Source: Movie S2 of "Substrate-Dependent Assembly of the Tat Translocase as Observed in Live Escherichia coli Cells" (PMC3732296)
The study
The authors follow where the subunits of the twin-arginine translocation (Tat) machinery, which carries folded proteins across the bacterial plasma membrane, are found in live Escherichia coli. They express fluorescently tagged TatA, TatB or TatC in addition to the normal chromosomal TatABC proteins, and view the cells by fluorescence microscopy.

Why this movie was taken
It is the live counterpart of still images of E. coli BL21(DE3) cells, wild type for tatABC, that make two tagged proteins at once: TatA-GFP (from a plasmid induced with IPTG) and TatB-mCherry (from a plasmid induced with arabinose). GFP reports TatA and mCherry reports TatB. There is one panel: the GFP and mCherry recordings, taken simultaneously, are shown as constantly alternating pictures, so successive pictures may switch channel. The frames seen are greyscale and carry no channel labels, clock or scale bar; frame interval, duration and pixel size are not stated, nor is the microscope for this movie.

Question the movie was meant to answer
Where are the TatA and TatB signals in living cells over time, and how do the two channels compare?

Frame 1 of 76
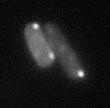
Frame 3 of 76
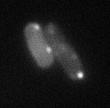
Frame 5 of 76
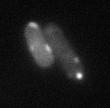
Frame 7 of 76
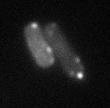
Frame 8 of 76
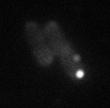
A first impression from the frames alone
Large mobile cluster of the first subunit travels without a detectable tagged partner. Seen: the cluster is bright on one flank, blurred near midcell, then bright on the opposite edge (21, 23), while the following second-channel pictures (22, 24) are blank at those sites. The neighbour shows second-subunit clusters in the same exposures, so that channel could detect one. Established: TatA is generally thought to gather at TatBC. Inference: if the first channel is TatA, this is a TatA-rich body with little tagged TatB, held by untagged Tat proteins or formed by overproduction. If the channels are reversed, it is a TatB-rich body without tagged TatA, also of interest.

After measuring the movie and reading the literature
A roaming TatA cluster carries no visible TatB
In one of two bacteria, a single bright cluster that is probably the transport protein TatA wandered across the cell in 17 successive picture pairs with no detectable tagged TatB, while a fainter cluster in the neighbouring cell showed both signals in all 14 pairs where it could be measured.

What cannot be tested comes first: the movie has no channel labels, no strain lacking TatB and TatC, and no tag on the cells' own Tat proteins. What builds the cluster is therefore inferred.

Tat transport needs TatA, which gathers in many copies, and a TatB-TatC receptor. Two adjacent cells carry TatA-GFP and TatB-mCherry on top of their normal Tat proteins. The first reader saw a cluster cross the left cell without a TatB partner.

That holds for one cluster in one of two cells. From frame 1 to 33 it ranges over about 20 by 13 pixels, with a median step of 4.5 pixels, against 1.1 and 1.5 for two slower clusters. The even/odd ratio exceeds 0.2 in 0 of 17 pairs, against 14 of 14 for a fainter cluster in the neighbour. The mean even signal is 0.5 +/- 0.8 where the odd signal is 109; a synthetic partner of 5% is recovered. Channel offset, lags, midpoints and searches out to 6 pixels reveal nothing. Comparing cells within a frame pair is immune to the display rescaling.

Several measurements limit the claim. The same cell's top cluster has weak second-channel signal (p=0.005). The cell also has repeated second-channel foci at its poles, and one in mid-cell at frame 24 without an odd partner. After frame 33 the clusters meet near the top pole and the merged body is positive on average, though not at frame 38. Track identity across the largest steps is assumed.

Odd frames behave like the paper's TatA (variable lateral dots, haze) and even frames like its TatB (dominant polar dot). Given that, this is TatA without visible tagged TatB. The likeliest cause is ordinary: a receptor of untagged TatB and TatC. TatA foci are absent without Tat proteins and strictly TatBC-dependent elsewhere. A detached TatA polymer is possible; its larger steps would suit, but that comparison rests on three clusters.

The source paper partly contains this. Its Fig. 7E shows several green-only dots, and its text calls TatA dots more heterogeneous, with the brightest co-localizing. The movie legend describes only the right cell and its congruent movements. What remains new is the measured persistence of one exception in the colocalization movie itself. Movie S1 has no TatB channel. Tagged chromosomal TatB or TatC with TatA-GFP, tracked in two colours, would decide.

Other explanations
1. TatA polymer detached from any TatBC receptor (about 15-20%). For: 0 of 17 pairs positive; it steps 3-4 times further than the two slower clusters. Against: TatA foci need TatBC to form (not shown to persist without it). Mobility compares one cluster with one or two others, and position (flank or pole) and cell differ too.
2. Overproduction aggregate (about 10%). For: plasmid expression, strong haze. Against: foci absent in delta-tat and reduced by CCCP (Fig. 5B, a few remain visible), though those controls use other induction conditions.
3. Misalignment, non-simultaneous channels, blur or scaling (about 5%). Against: offset, lag, midpoint and 2-6 px search tests all null, injection recovered. For: steps up to 10 px; the injected spot was not motion-blurred.
4. Channels reversed (about 10%): a TatB body without TatA. Fits Figs 6 and 7 less well.
5. Bleached or immature mCherry in this cluster only. Against bleaching: absent from the first pair. Selective immaturity cannot be excluded.
6. Bleed-through of GFP producing the late merged signal. The roamer limits bleed-through to about 2% before frame 34; display gain then rises several-fold, so a part is possible. The zero at frame 38 argues against it being all.
7. Two different clusters joined in one track across frames 13-19 (steps 8-10 px). Not excluded; both segments are separately null (frames 1-9: -0.6; 11-19: -1.0; 21-33: +2.3), so composition does not depend on it, roaming does.

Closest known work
Nearest: PMC3732296 (source; opened). Same: same experiment, green-only dots in Fig. 7E, mobile TatA dots in Movie S1. Left as new: the time-resolved measurement that one such dot stays without detectable TatB-mCherry over 17 pairs while roaming.
PMC5601993 (Alcock 2017; opened, passages): mobile TatA-YFP spots, strictly TatBC-dependent; no second-colour TatB in the passages read.
PMC10092561 (2022; opened, passages): substrate-induced, TatBC-linked TatA-YFP foci; no two-colour tracking in the passages read.
PMC11178869 (Werner 2024; opened, passages): TatA clusters associate laterally with TatBC complexes, biochemically.
PMC4361764 (Taubert 2015; opened, passages): freely diffusing TatA associations distinct from few polar TatC-containing foci; no roaming bright cluster.
PMC5396077 (Smith 2017; opened, passages): immunogold TatA clusters only on TatBC overexpression; fixed cells.
Leake 2008 and Alcock 2013 are known only through citations; not opened, and could contain closer data.

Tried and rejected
Disk-to-ring ratios without a null: confounded by edge and haze, replaced by local-plane fits, shuffles and injections. Haze-template fit: roamer also null (p=0.92) but absorbs slow clusters, so not used for the top cluster. Odd frame paired with previous even frame: worse fit. A partner nearby but displaced, or halfway along the step: none. Calling the whole cell TatB-free: rejected by its polar foci and top cluster. Following the roamer past frame 33: identity lost on meeting other clusters. Late TatB/TatA ratio: noise and display gain rise several-fold, not quantified. Motion-blurred injection and a count of green-only dots in Fig. 7E were not done.

